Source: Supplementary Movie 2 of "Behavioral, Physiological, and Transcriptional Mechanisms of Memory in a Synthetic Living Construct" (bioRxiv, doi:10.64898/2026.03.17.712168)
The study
The authors make basal Xenobots, small self-assembling bodies grown from Xenopus laevis embryonic ectodermal explants ("animal caps"), with no nerves or muscles and driven by surface cilia, and test how chemical stimuli affect them.

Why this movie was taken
A day-7 motile Xenobot sits near the middle of a custom agarose chamber, 1 cm wide and 5 cm long, in 0.75X MMR. It is filmed before, during and after yellow food coloring (non-specific control) is added at one end and Xenopus embryo extract (homogenized stage 8/9 embryos) at the opposite end, far from the Xenobot so that adding liquid should not push it. Single view through a dissection microscope eyepiece, no fluorescent marker; yellow-green colour is the dye, and the extract has no stated marker. Time-lapse at one frame per 2 s; the authors' movie plays 1 min of real time per second, but this file seems to repeat frames. No clock or scale bar in the frames seen; exact addition times are not given.

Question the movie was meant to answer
Does the Xenobot's motion, measured as rotations per minute, differ before and after each addition?

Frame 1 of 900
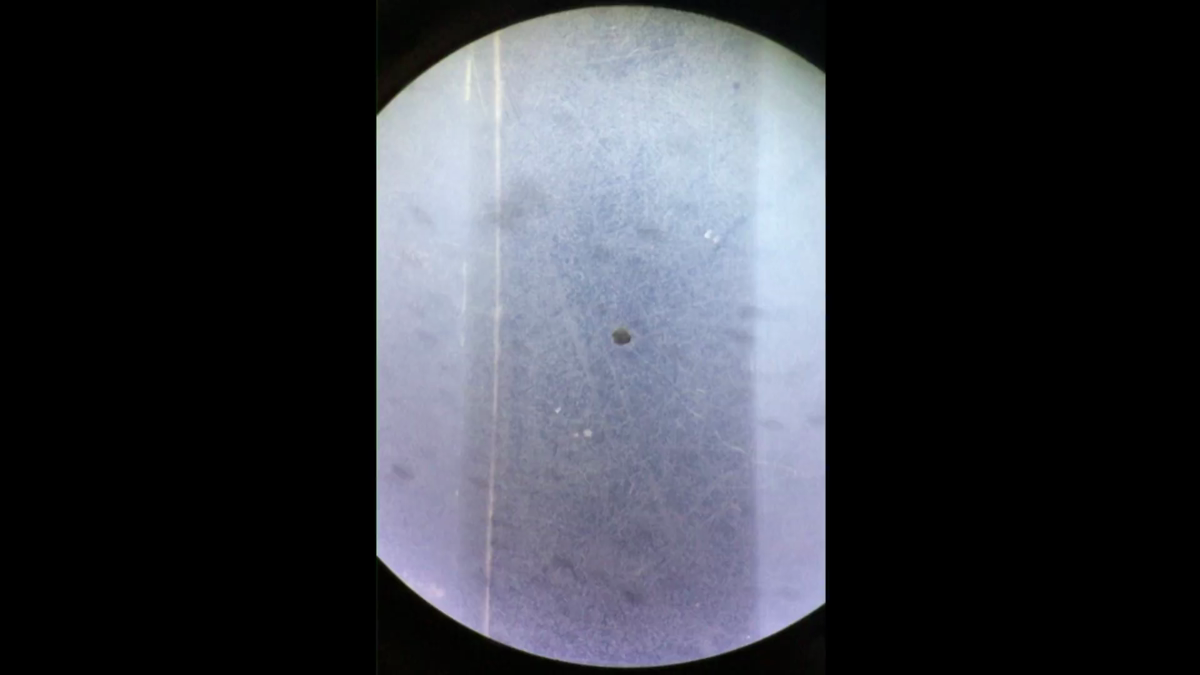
The Xenobot is a ball of embryonic frog skin that moves itself with cilia, and it is probably still in its unstimulated baseline state: no yellow-green dye has reached the visible chamber, although unmarked extract could not be seen. It sits near the chamber's midline as a compact, slightly angular dark body, roughly 0.7 mm across judging by the 1 cm channel. Melanin and residual yolk, which also fuels these unfed cells, probably make it opaque.

In other work, animal-cap ectoderm left to itself becomes mucociliary epidermis, with multiciliated cells scattered among mucus-secreting goblet cells, ionocytes and small secretory cells that release serotonin. Each multiciliated cell carries many cilia that beat in a shared direction. Uneven placement or alignment of these cells over the body would leave a net torque, so the bot turns or circles. The cilia are too small to resolve here, and one frame cannot show whether it is rotating.

The experiment asks whether this nerveless tissue senses dissolved chemicals and changes its propulsion. Embryo extract could carry cell-derived signals such as nucleotides, ions or peptides, which might alter ciliary beating through calcium or serotonin; the dye controls for adding a non-specific substance.

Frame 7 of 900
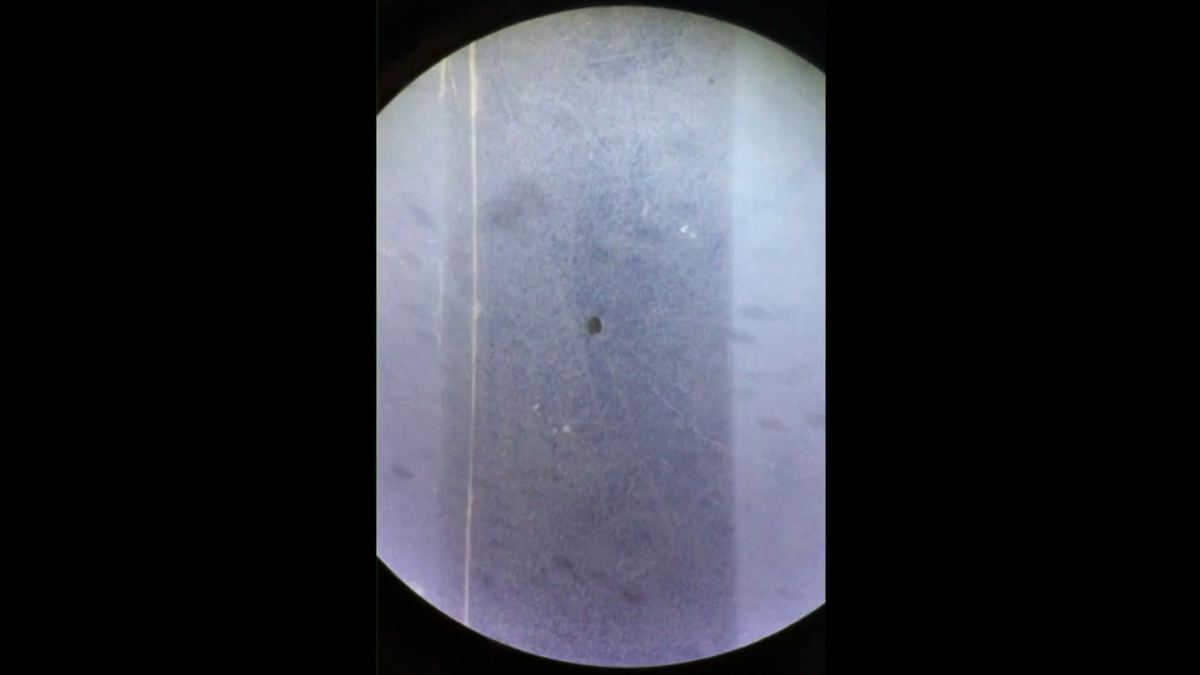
The Xenobot is turning under its own ciliary drive with no dye in view, so this is probably still baseline motility. Its slightly elongated body lies across the chamber at first, tilts through intermediate angles, and ends up roughly along the chamber's length, close to a quarter turn and apparently counterclockwise. A roll out of the plane could mimic part of this.

Most of its sideways shift is the whole chamber moving in the view. Measured against debris on the chamber floor, the bot travels only about 0.2-0.3 mm, less than half its body width. Turning therefore outweighs travel, which fits a torque from multiciliated cells that are unevenly placed or aligned, with much of their forward thrust cancelling. A current in the fluid could contribute, but the debris stays in place, though it may be stuck down. Because file frames may repeat, this short stretch cannot give a reliable rotation rate.

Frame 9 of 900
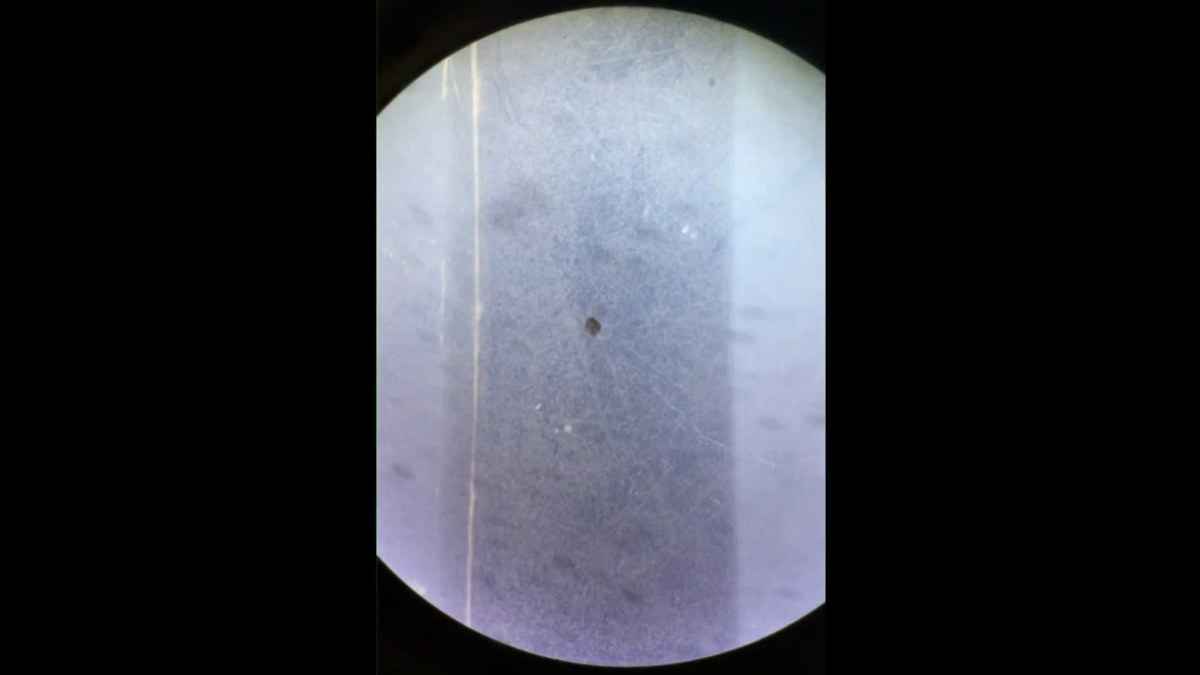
The Xenobot probably keeps turning under steady ciliary drive, with no sign yet of a response to a stimulus. Its long axis, which lay nearly along the chamber, now leans slightly and its outline looks more angular. That would continue the earlier counterclockwise turn, but the change is small enough that a slight roll of an irregular body could also explain it.

Relative to the floor debris, the body's centre moves only about 0.1 mm, a small fraction of its width, so thrust from its multiciliated cells still seems to yield little net travel. The nearby debris shows no matching displacement, giving no evidence of a strong current carrying the bot, although stuck debris would not reveal one.

No dye is visible, and the slight overall brightening is lighting or exposure rather than chemistry reaching the tissue. Unmarked extract cannot be excluded, but this still reads best as baseline.

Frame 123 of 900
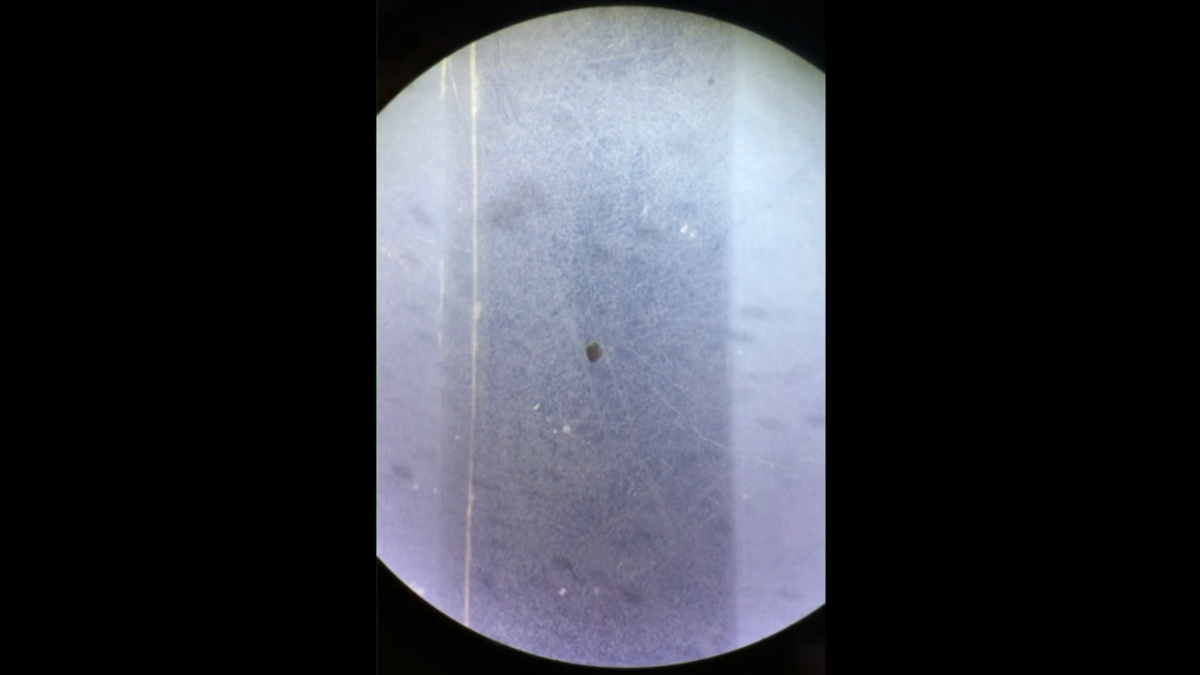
The Xenobot circles steadily on its cilia, turning counterclockwise about five and a half times while its centre runs round a loop about 0.5 mm wide. Each loop takes close to 21 file frames, about 1.45 rotations per minute if no frames repeat, and the pace hardly varies, so this is a firm unstimulated baseline. The same face of the body leads through every loop and the outline turns without much change of shape. That is what a push from multiciliated cells fixed in the tissue would give, with little rolling out of the plane.

The whole loop also slides along the chamber by about 0.5 mm, roughly 0.1 mm per turn. The bot ends about 1 mm from where it began only because it is now at the opposite side of its loop, so ciliary thrust still mostly goes into turning. A purely body-fixed push would close each circle, so something outside the body, such as a tilted floor, the body's contact with it or a weak current, probably gives the slide its direction.

Pale specks move far faster than the bot and share none of its path, so they are probably dust or reflections at the liquid surface and say little about flow at the floor. No dye is visible.

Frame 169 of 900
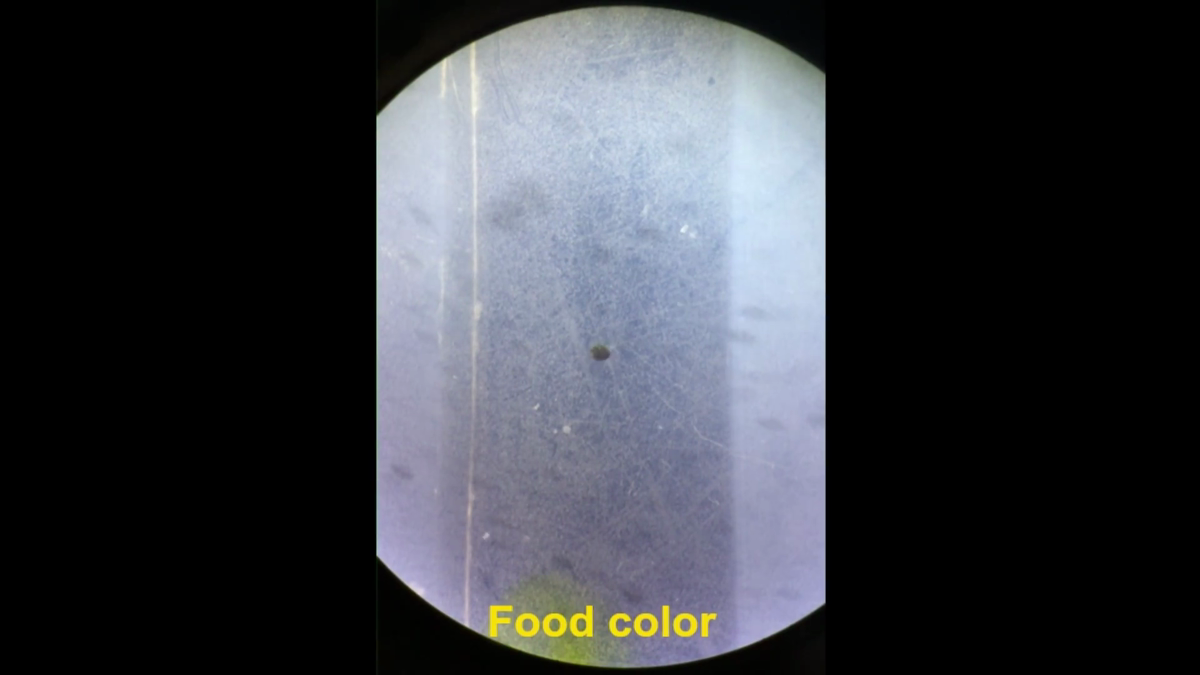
The Xenobot keeps its steady circling as the food coloring enters, and the dye has not visibly reached its skin. It makes about 2.2 counterclockwise turns at the same pace as before, one per 20-21 file frames, round a loop still about 0.5 mm wide. The slow slide of the loop along the chamber continues too, by about 0.2 mm, so the earlier drift has not stopped; it is only small beside the side-to-side swing of each loop. Turning and thrust therefore stay locked together, as expected if beat direction and cell placement are built into the tissue.

The dye forms a rounded plume that grows late in this interval, yet its visible edge remains roughly 8 mm from the bot. It spreads too fast for diffusion alone, so injection momentum or density flow probably carries it. The bot is not pushed off its loop, so adding this liquid has so far disturbed neither its path nor its rhythm.

Two pale specks move together at fixed spacing, and others shift in step with them, so they are probably reflections or dust on the liquid surface.

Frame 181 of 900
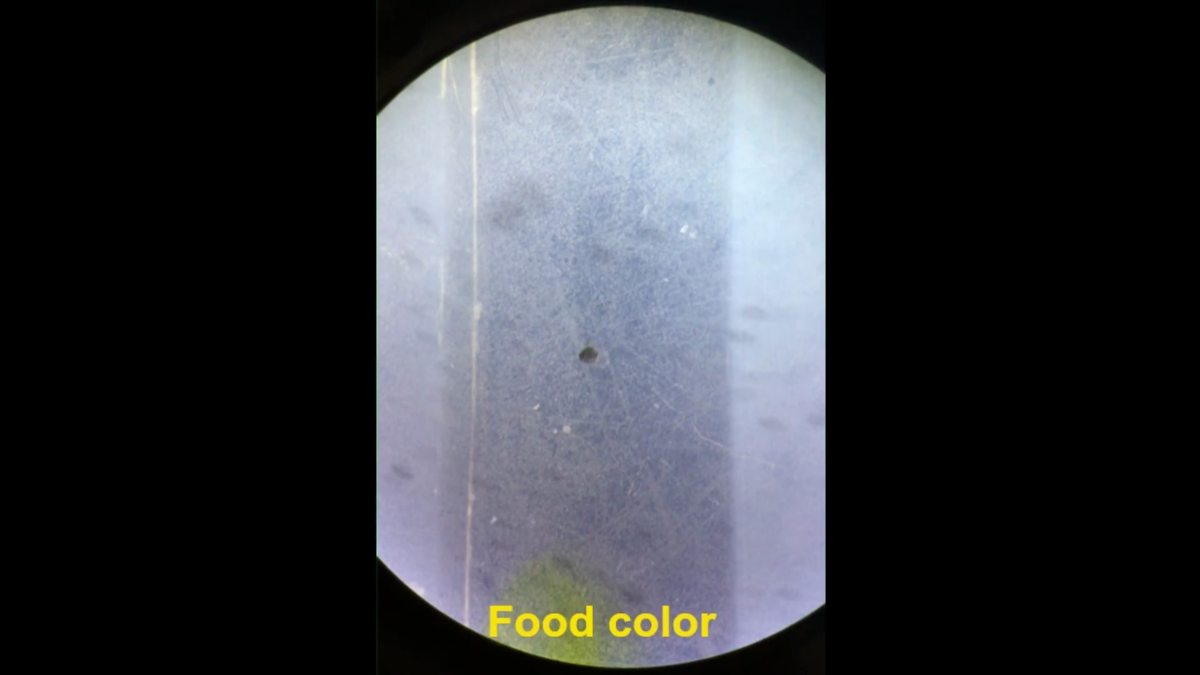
The Xenobot is circling under a ciliary thrust that turns with its body, and distant food coloring has not visibly changed this. Its long axis swings counterclockwise through a little over half a turn, from crosswise to lengthwise and on past crosswise, while its centre traces a matching arc about 0.5 mm wide in the same direction. Turn and orbit stay locked, which supports the tight-circling interpretation: beat direction and multiciliated-cell placement are probably fixed in the tissue, so its net push rotates with it. A passive drift would not readily produce this coupling, and floor debris stays put.

The pace, about 0.6 of a turn in 12 file frames, is roughly 1.5 rotations per minute if no frames are repeated, practically the same as before the dye.

The dye plume advances by about 1 mm and its visible edge remains about 7 mm away, so this shows persistent motility during dye addition, not yet insensitivity to dye contact.

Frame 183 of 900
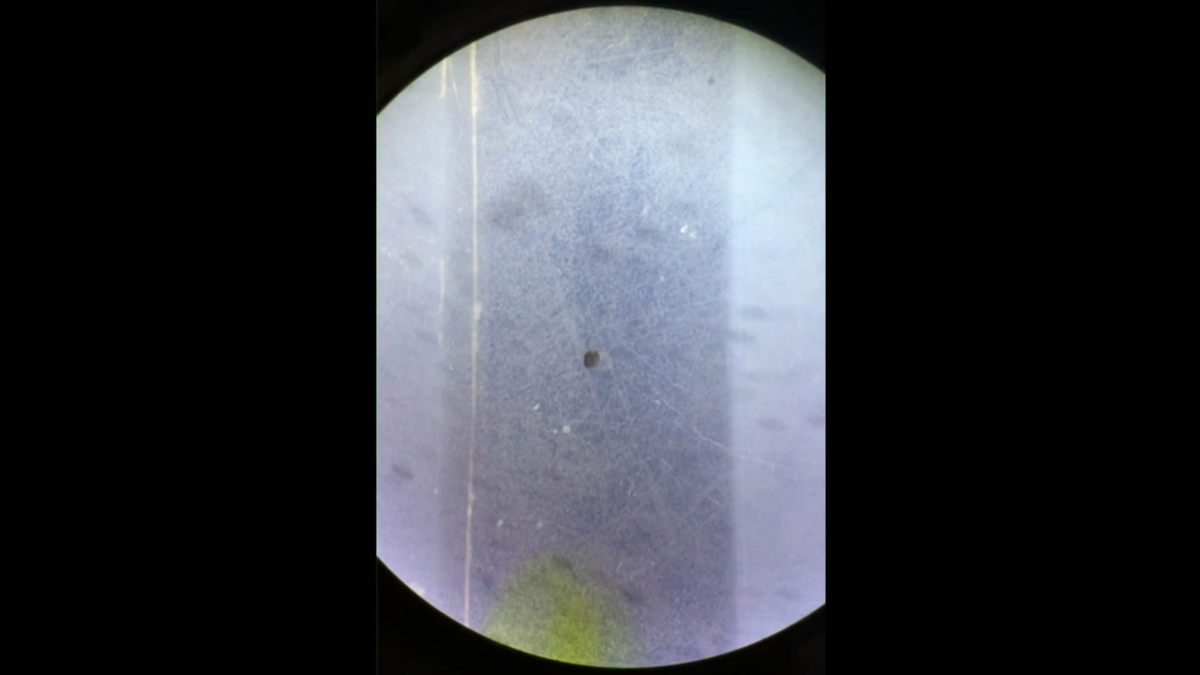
The Xenobot continues to propel itself on cilia while the food coloring remains far from its skin. In this short step its body turns counterclockwise by about 36-45°, from mostly crosswise to tilted, and its centre moves about 0.2 mm along its loop, slightly toward the dye end, while floor debris stays put. Both match the pace of the loops before it, so this is the next part of the same circle rather than attraction, avoidance or a faster turn. The step also runs against any push from the incoming plume.

The outline looks more compact because the angular body is seen at another angle of its spin. Its size and proportions stay as they were throughout the earlier loops, so no roll out of the plane is needed, and a torque about one upright axis explains the motion.

The plume becomes denser, but its front barely advances and remains about 7 mm away. No response to dye contact can be judged yet.

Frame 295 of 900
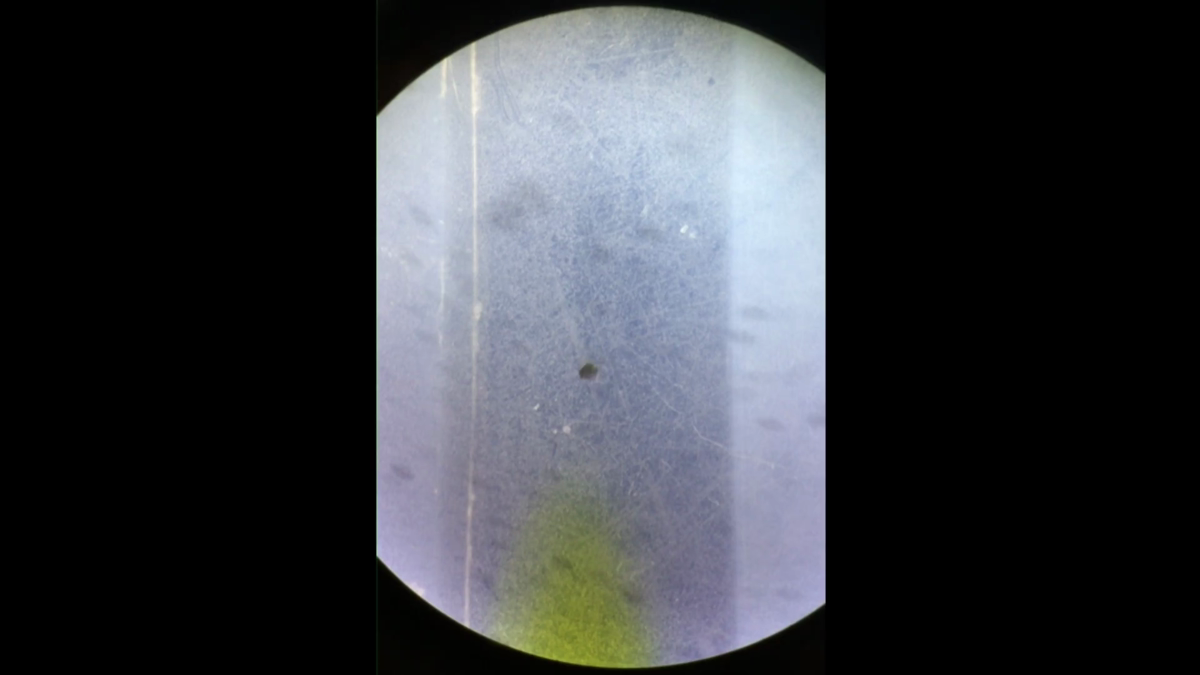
The Xenobot has begun to circle faster although no visible dye has touched its skin and the extract has not been added. It makes almost six counterclockwise turns, each a little shorter than the last, from about 20 file frames per turn to about 18, or roughly 1.5 to 1.65 rotations per minute if no frames repeat. Before the dye went in, the pace had been flat at about 1.45, so the rise follows dye addition closely. The loop keeps its 0.5 mm width, so turning and forward motion quicken together and the balance of pushes over the body seems unchanged. More vigorous beating over the whole skin would do this, but the cilia cannot be seen.

The cause is open. Dilute dye or its solvent running ahead of the visible edge could reach the skin, or pipetting could have disturbed the water. Gradual warming under the lamp is another possibility.

The loop also slides about 0.6 mm toward the dye end, again about 0.1 mm per turn, which continues its dye-free drift and gives no sign of attraction. The visible dye front advances about 3 mm, cutting the gap to roughly 4 mm. Diffusion would probably cover only a fraction of that, so slow density flow likely carries it.

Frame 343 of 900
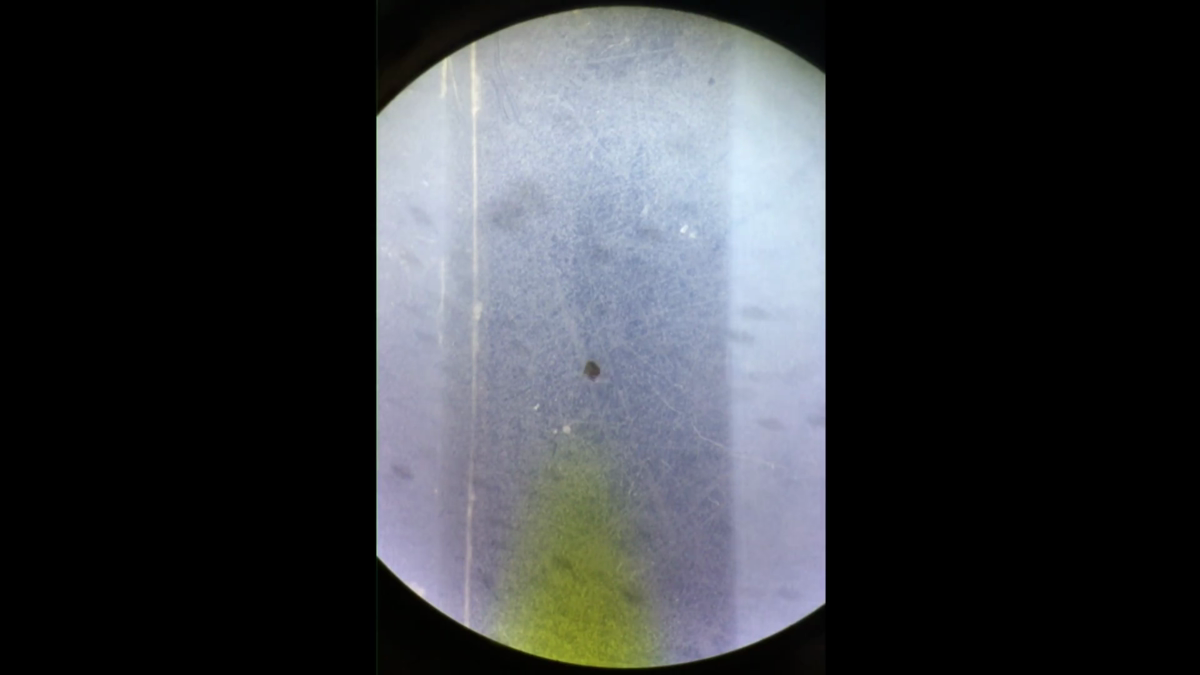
The Xenobot keeps circling on its own ciliary thrust as embryo extract goes in at the far end, and the slow quickening that began after dye addition simply continues. A caption marks the addition early in this interval, so the preceding frames count as pre-extract, settling my earlier doubt about unmarked extract. Pale swirling streaks appear there and soon fade, probably the first wisps of extract or liquid disturbed by pipetting, about 12 mm from the bot.

The bot makes about 2.7 counterclockwise turns at some 17.6 file frames each, about 1.7 rotations per minute if no frames repeat. Its loop stays about 0.5 mm wide and slides about 0.3 mm toward the dye end, the same 0.1 mm per turn as at baseline. It therefore was not visibly pushed, and there is no abrupt change of pace or path when the extract enters.

The visible dye front advances roughly 1.5 mm, to 2-2.5 mm away. Diffusion could not bring extract molecules to the skin this soon, so the faster turning at this stage cannot readily be credited to extract.

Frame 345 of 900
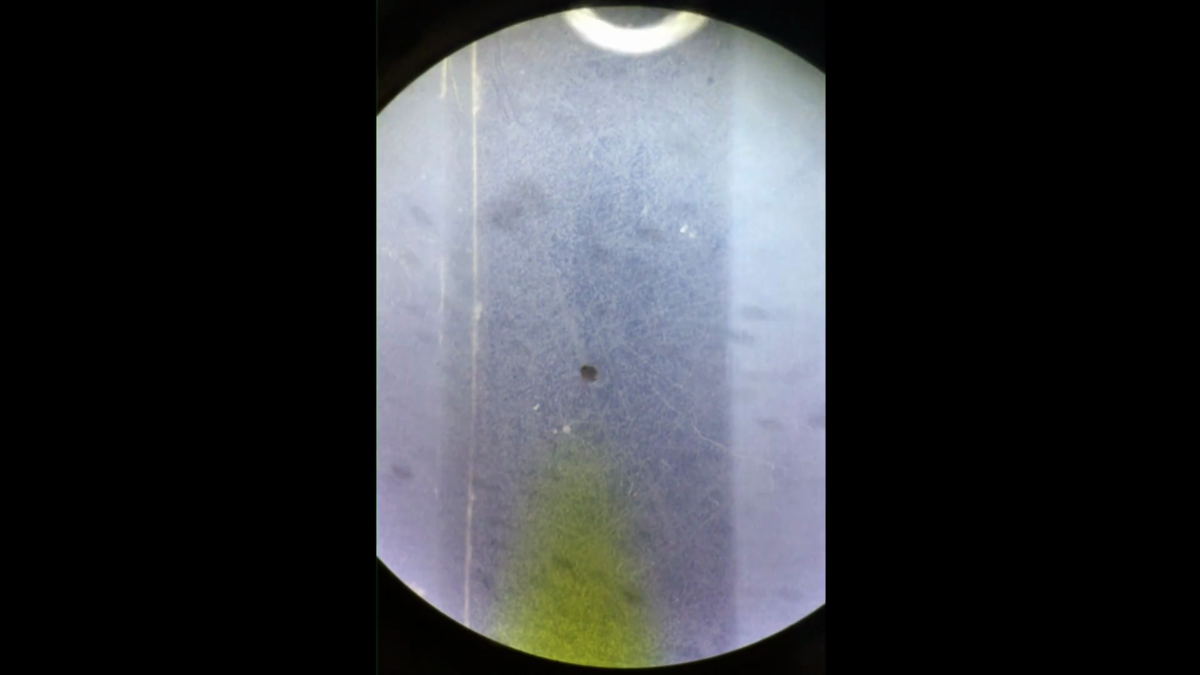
The Xenobot is still circling under its cilia while the embryo extract is being added, with no clear response to it. The body turns counterclockwise by about 30-40° and shifts about 0.15 mm obliquely toward the dye side, which is the next short arc of its loop. The step is no larger than the ones before extract. Although it points away from the extract end, its size and curve are those of ordinary circling, so there is no evidence that the added liquid pushed it.

A bright arc appears at the extract end, probably light reflecting from a liquid surface disturbed during addition. It does not show where the extract is, and at about 12 mm away, diffusion could not bring extract molecules to the skin in a few seconds.

The dye front barely advances and remains roughly 2 mm away.

